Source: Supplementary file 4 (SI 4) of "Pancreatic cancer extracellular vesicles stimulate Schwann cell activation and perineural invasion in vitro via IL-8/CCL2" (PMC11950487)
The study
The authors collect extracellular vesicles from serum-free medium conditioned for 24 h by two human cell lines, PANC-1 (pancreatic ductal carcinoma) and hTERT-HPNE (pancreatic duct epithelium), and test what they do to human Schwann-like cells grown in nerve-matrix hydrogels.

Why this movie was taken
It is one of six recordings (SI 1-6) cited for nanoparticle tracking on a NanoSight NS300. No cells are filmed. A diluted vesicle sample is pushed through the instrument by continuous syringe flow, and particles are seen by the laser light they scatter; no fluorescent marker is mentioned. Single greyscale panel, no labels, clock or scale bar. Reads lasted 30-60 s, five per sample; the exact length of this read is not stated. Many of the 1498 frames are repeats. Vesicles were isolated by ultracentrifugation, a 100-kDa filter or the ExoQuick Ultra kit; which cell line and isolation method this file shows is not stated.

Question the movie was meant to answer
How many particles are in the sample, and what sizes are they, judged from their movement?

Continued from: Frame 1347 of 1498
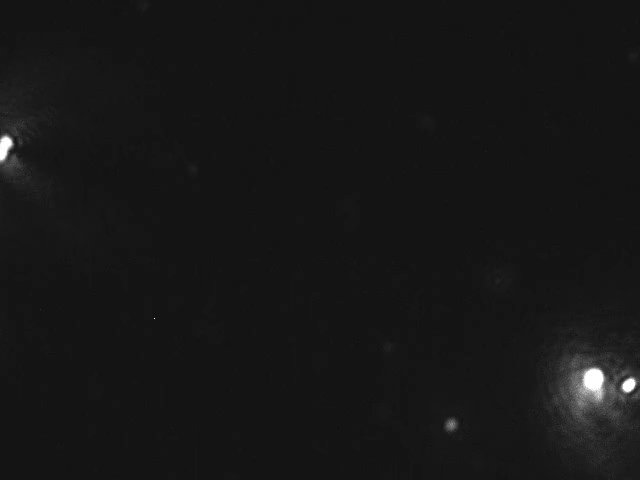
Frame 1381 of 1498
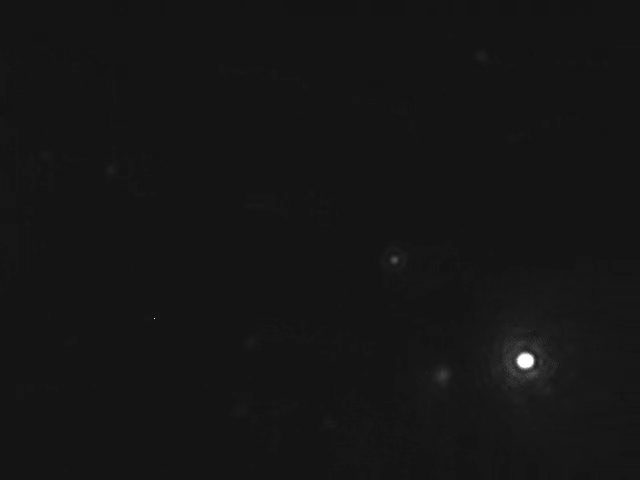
The two bright neighbours turn out to be separate bodies. Their spacing more than doubles as the flow carries the leader nearly half as far again as the follower, which rules out a rigid aggregate with two bright points. Its opening as they advance argues against loose binding too, whether diffusion or different depths drive it.

The leader loses most of its scatter within a few frames, briefly shows two lobes, becomes one spot again and keeps dimming. An irregular body turning would explain the transient lobes, while the lasting loss probably reflects leaving focus or the beam. My label of a fourth giant is therefore uncertain. The follower stays saturated and nearly round, yet moves unevenly and shifts across the stream by about a fifth of its advance, so brightness alone does not mark a slow diffuser.

The ringed particle sharpens, probably nearing focus, and now advances without stalling; the sharp vesicle fades almost away. Drift clears the earlier giant and its glow. The dim particle it had masked has already left at the exit, while a different dim vesicle, which had followed upstream of the giant and faded for a time, travels on. That second case shows a vesicle lost to view and recovered without having been destroyed.

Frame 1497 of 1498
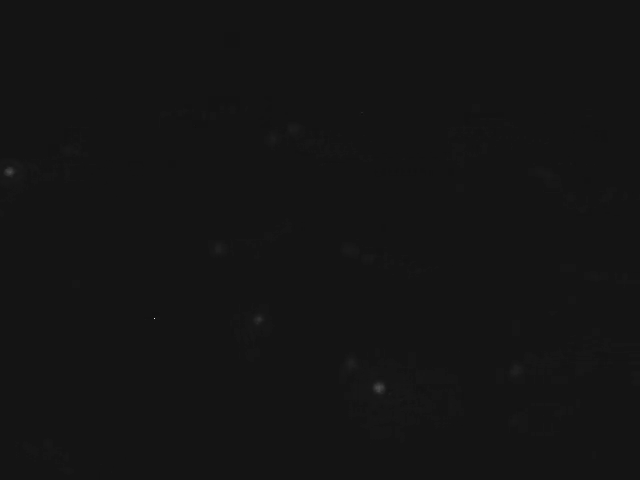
The flow keeps the suspension moving to the end of the read, yet both dazzling particles are lost before they reach the exit. The saturated follower first shifts across the stream farther than it advances, covering half its neighbours' distance, then keeps pace with them. It fades, collapses to a faint spot and disappears about two thirds of the way across. A fresh bright arrival enters near saturation, holds that brightness as it begins to cross, then dims steadily over about twenty frames and is gone after roughly a quarter of the field. Other particles stay visible throughout, so the laser did not fail. Each bright body probably left focus or the beam; neither visibly fragments.

The formerly ringed particle, now sharp, drifts steadily to the exit while veering across the stream opposite to the follower's early shift, which fits independent diffusion. Two newcomers upstream converge to less than half their starting spacing but stay distinct, so binding is not shown.

The read ends sparse, with mostly dim scatterers. Brightness has proved an unreliable guide to size, and early losses shorten the tracks from which diffusion must be estimated.

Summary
Cultured duct-lineage cells shed vesicles into their medium. Isolated and diluted, these drift passively: syringe flow carries them in one direction while water molecules add random steps that are larger for smaller bodies. Times are frame numbers because the movie has no clock.

Before the first note, a dazzling particle entered by about 300 and crossed to about 511 with changing flares; a smaller saturated companion behind it, in view from about 373, faded to a modest spot by 496. At 505-511, dim, well-separated particles moved mainly one way. By 651 the flow had replaced nearly all of them. A second dazzling particle entered by 675 and lost its scatter progressively, vanishing in mid-field by 727. The field thinned by 951, refilled, then thinned again by 1079.

A third giant crossed from about 1183 to 1350. It resolved into two touching cores at 1219, and its scatter swung repeatedly, as at 1301, probably because an irregular body was turning. A bright pair seen by 1347 separated by 1381, and the follower faded out by about 1465; another bright arrival faded by 1492. The read ended sparse at 1497. No particle visibly split, fused or grew.

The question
The movie answers this partly for number and not for absolute size. About five to ten particles are usually discernible at once (505, 817, 1497), so the diluted sample is sparse. A concentration would need the imaged volume, dilution and repeat reads. Counts are biased by glare, which probably masked a dim particle near 1325, as expected from other work in which small vesicles are partly obscured by larger, brighter ones [PMC3760643]. Saturated scatter was in view for about a third of the read. Mid-field losses (541-589, 1311, 1453-1492) and compression of faint images bias them too.

Independent sideways wander shows that diffusion is present. The third giant's cross-stream steps were about half as large as those of most vesicles followed, or roughly a quarter of the variance, which fits a body several times wider. Diameters need many drift-corrected steps, frame interval, scale, temperature and viscosity. Repeated frames and short tracks limit this further, and brightness is no substitute.

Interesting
1. The suspension contains rare, intact, probably irregular giants (300-511, 667-727, 1183-1350). The two-core giant could be joined vesicles, a protein aggregate, a large vesicle or a contaminant. I am fairly sure it was reorienting, but unsure of its composition. Cryo-electron microscopy, detergent lysis, and comparison of isolation methods with unconditioned-medium controls would test this.

2. Brightness and mobility may be uncoupled: a saturated, nearly round particle took cross-stream steps as large as those of much dimmer vesicles (1351-1453). Drift along the stream cannot explain that, so it might be compact with a high refractive index, although localisation error may contribute. My confidence is moderate for its mobility and low for the cause. Stopped-flow tracking with calibrated scatter, plus membrane and protein labels, would test it.

3. Close neighbours did not stay together: one pair overlapped and separated (693-739), and another spread apart (1347-1381). Vesicles may have little tendency to stick at this dilution, but projection may mean they never touched. My confidence is low. Three-dimensional tracking and size distributions measured over hours at several concentrations and salt levels would test it.

